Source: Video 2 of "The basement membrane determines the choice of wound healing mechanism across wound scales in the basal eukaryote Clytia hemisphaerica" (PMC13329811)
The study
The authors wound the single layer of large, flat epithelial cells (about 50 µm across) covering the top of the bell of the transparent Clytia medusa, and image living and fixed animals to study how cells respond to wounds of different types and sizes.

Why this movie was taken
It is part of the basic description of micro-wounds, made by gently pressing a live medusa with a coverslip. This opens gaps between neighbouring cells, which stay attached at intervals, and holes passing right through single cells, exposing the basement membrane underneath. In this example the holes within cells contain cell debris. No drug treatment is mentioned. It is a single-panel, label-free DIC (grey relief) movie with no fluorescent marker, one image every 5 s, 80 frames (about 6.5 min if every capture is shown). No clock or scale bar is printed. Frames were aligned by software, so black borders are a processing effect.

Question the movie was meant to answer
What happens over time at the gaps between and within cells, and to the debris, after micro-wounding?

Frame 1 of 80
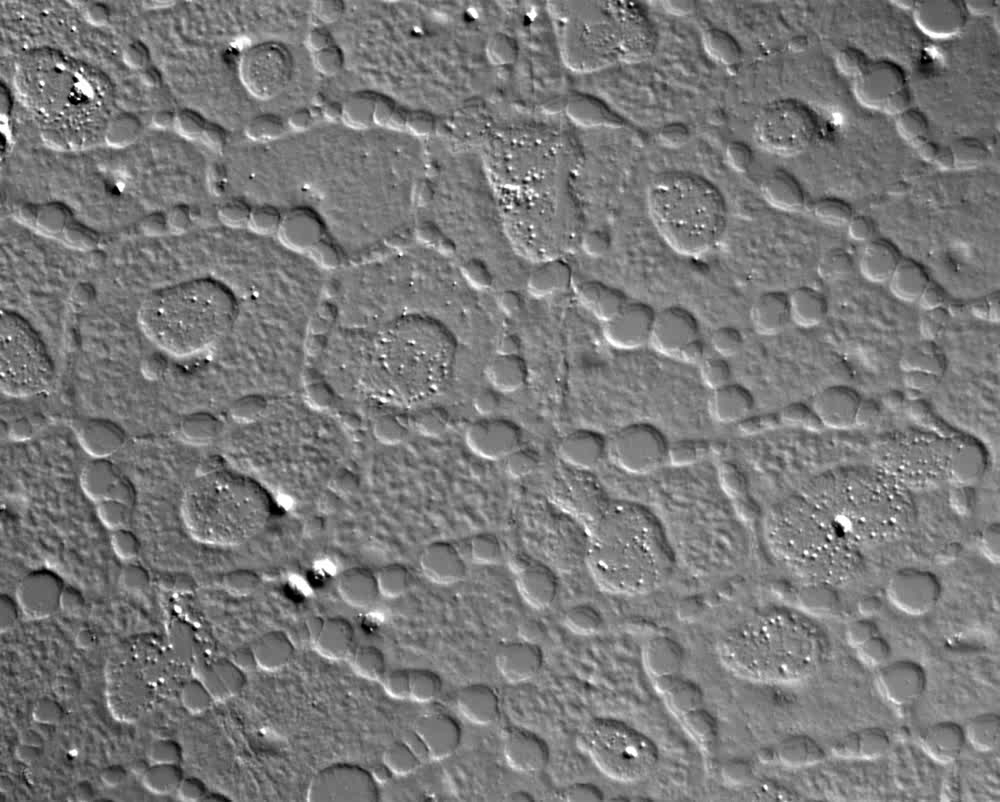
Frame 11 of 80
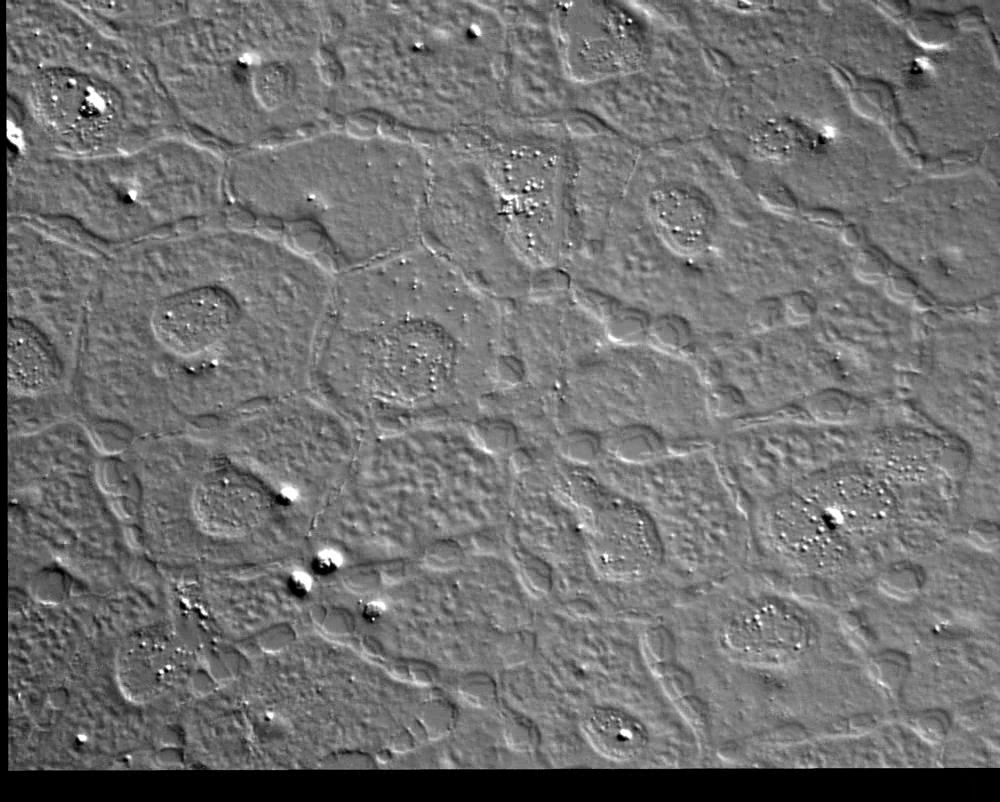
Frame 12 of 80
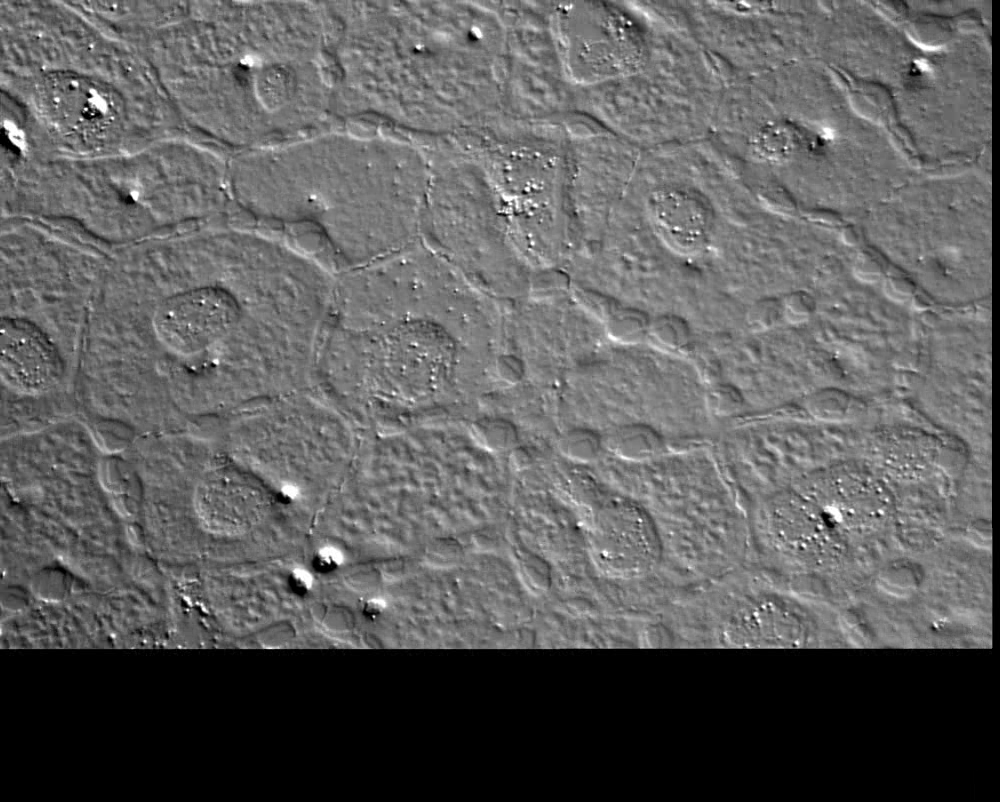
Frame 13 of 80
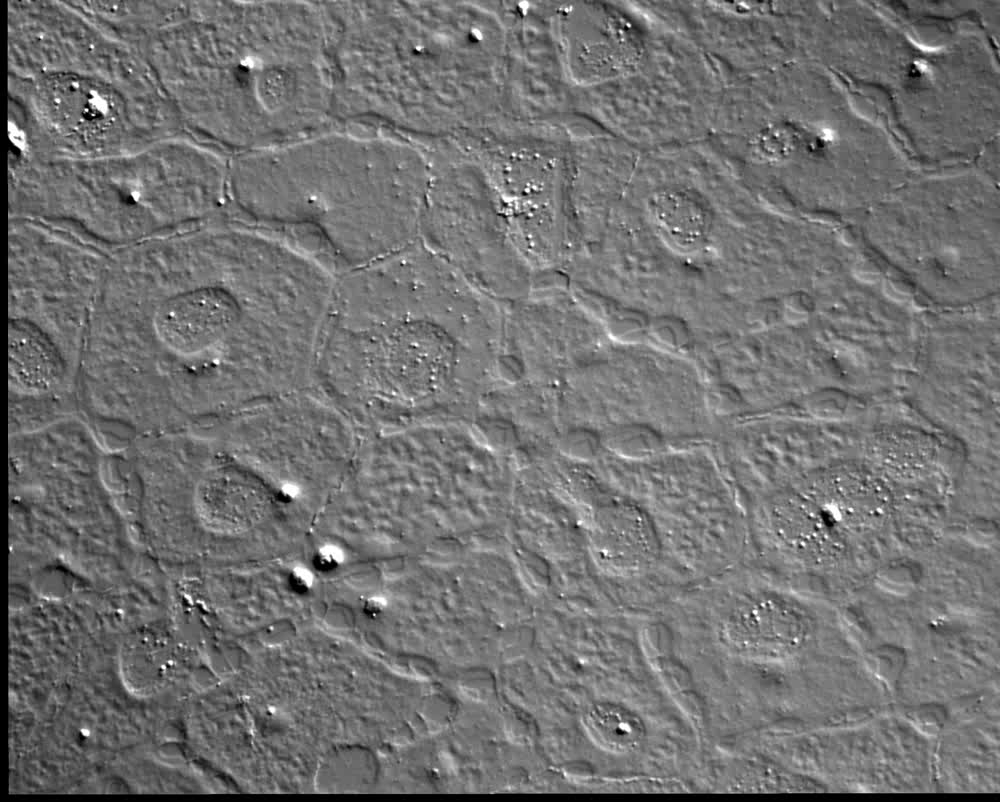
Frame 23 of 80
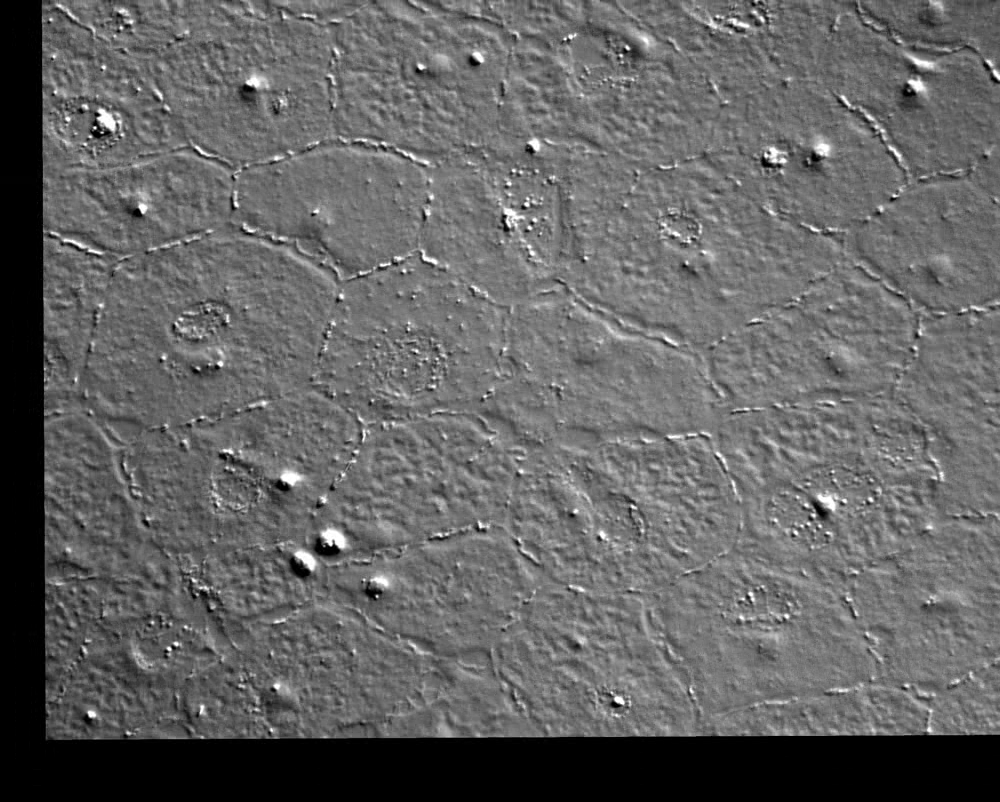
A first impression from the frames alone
The epithelium goes on shrinking long after the border gaps have closed. Seen: landmarks draw together throughout. My notes measured about 14% loss of area by the time border gaps are sealed and about 27% by the end, with early shrinkage stronger along one axis. Neighbours keep their order. Inference: gap closure cannot explain the later half, so the cells must become taller or folded, or the underlying mesoglea must recoil too. Wounding may trigger a tissue-scale contraction, or the medusa may be relaxing after compression. The comparison with drug-treated companion movies points to actin, but the start times after wounding may differ.

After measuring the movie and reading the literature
Stretched jellyfish skin shrinks back after wounds close
In one movie of a jellyfish's outer cell layer, torn by pressing with a coverslip, the whole layer keeps shrinking for minutes after the tears between cells close; the authors have already noted that such stretched cells return to smaller areas, and the cause is untested.

What cannot be tested comes first: no movie has beads in the jelly, a pre-wound image, a pressed-but-unwounded animal or matched start times. The cause of the shrinkage therefore stays open.

The shrinkage itself is real. In this movie landmarks across the field draw together, and tissue area falls to 0.71 of its starting value. Undoing the measured strain returns cell borders close to where they began. Alignment did not create it: the camera rectangle keeps its size while it rotates. The shrinkage is near-uniform but not perfectly so; a looser fit at four-frame steps and noisy tracking inside seven cells leave room for differences between cells.

The timing holds in this one movie. Gaps between cells are closed, beaded lines by about frames 23-25, when 17-18% of area has gone. Another 14% of what remains is then lost, levelling off around frame 60. Border gaps cannot explain that later part; holes inside cells may add a little. Thicker cells or a changed surface shape are inferences, as height was not imaged.

Some shrinkage occurs in six of seven companion movies, but the long continuation is shown in only one of four undrugged movies. S1 is too short, S4 stops at 0.84 and S3 partly re-expands. With drugs, one movie each, losses are about 20% in cytochalasin B and low latrunculin A, 11.5% and a stop in blebbistatin, and 1.3% in high latrunculin A.

The best account is that the coverslip stretches the sheet, which then returns toward resting size. Near-absence in high latrunculin A and the sustained rate in the main movie suggest that actin helps. Against that, undrugged S4 slows from the start like a passive recoil and resembles the blebbistatin movie, so myosin's part is not shown. The high-latrunculin sheet may have recoiled before filming or never been stretched.

The authors already know the basic fact. Their published reply says cells are stretched after the coverslip is added and then return to smaller areas, and suggests rebound of the jelly. The article describes actomyosin-dependent contraction. Fig. 2 outlines a cell that shrinks in low but not high latrunculin A; its cytochalasin B cell looks unchanged, unlike my measurement of movie S7. The earlier Clytia paper describes contraction and relaxation at wound seams. What is left as new is the measured time course and the share after border closure, in one animal.

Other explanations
1. Purely passive rebound of mesoglea and sheet (about 30%). For: bell flattened by coverslip, plateau, decaying rate in undrugged S4, early stop in blebbistatin, author statement. Against: 1.3% loss in the one high latrunculin A movie, and a main-movie rate that does not decay for 27 frames. A start-time mismatch could rescue it.

2. Wound-triggered contraction of the sheet beyond its resting size (about 12%). For: beading of borders coincides with the faster stretch of the curve. Against: no pre-wound area, no pressed-but-unwounded control; S4 and S3 do not go on shrinking.

3. Gap closure alone (about 1% for the late phase). Loss continues after border gaps are sealed. Holes within cells are still closing and add an unmeasured part.

4. Alignment scaling (below 1%): excluded by border geometry.

5. Tilt or changing bell curvature altering projected area (about 6% as main cause). A tilt alone would need about 45 deg to give 0.70, which would lose focus; muscle tone was not measured.

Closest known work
PMC13329811 (source, opened with its review file) is nearest: same shrinkage stated in words. Left as new: the time course, the 38% of loss that follows border closure in one movie, and an unreplicated drug comparison.

PMC5735930 (Kamran 2017, passages opened): small Clytia wounds go through crawling, zippering with contraction, then relaxation, with cell perimeters traced. Same contraction and relaxation idea; differs in being local to the wound seam and made by abrasion.

PMC10620158 (abstract opening only): extracellular ATP in Clytia healing; not sheet strain.
PMC6291457 and PMC3994776 (abstract openings only): fly tissue contraction and repair; related kind only.
Casares 2015, cited by the authors, was searched for and not found.

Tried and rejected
Alignment scaling: excluded. Tracking drift: 1-frame and 4-frame chains end at 0.705 and 0.704; the high latrunculin A movie, at 1.3%, shows that the tracker does not create large shrinkage. Per-cell interior strain: too noisy for a claim. Blebbistatin plateau as evidence for myosin: withdrawn, because undrugged S4 behaves alike. S3 fits are weaker (76% of patches in the fit), so its re-expansion is less certain. Short-run border fits discarded. S8 changes field at its end (frame 103; one failed step), so it was used to frame 100. First tracker run gave no output.

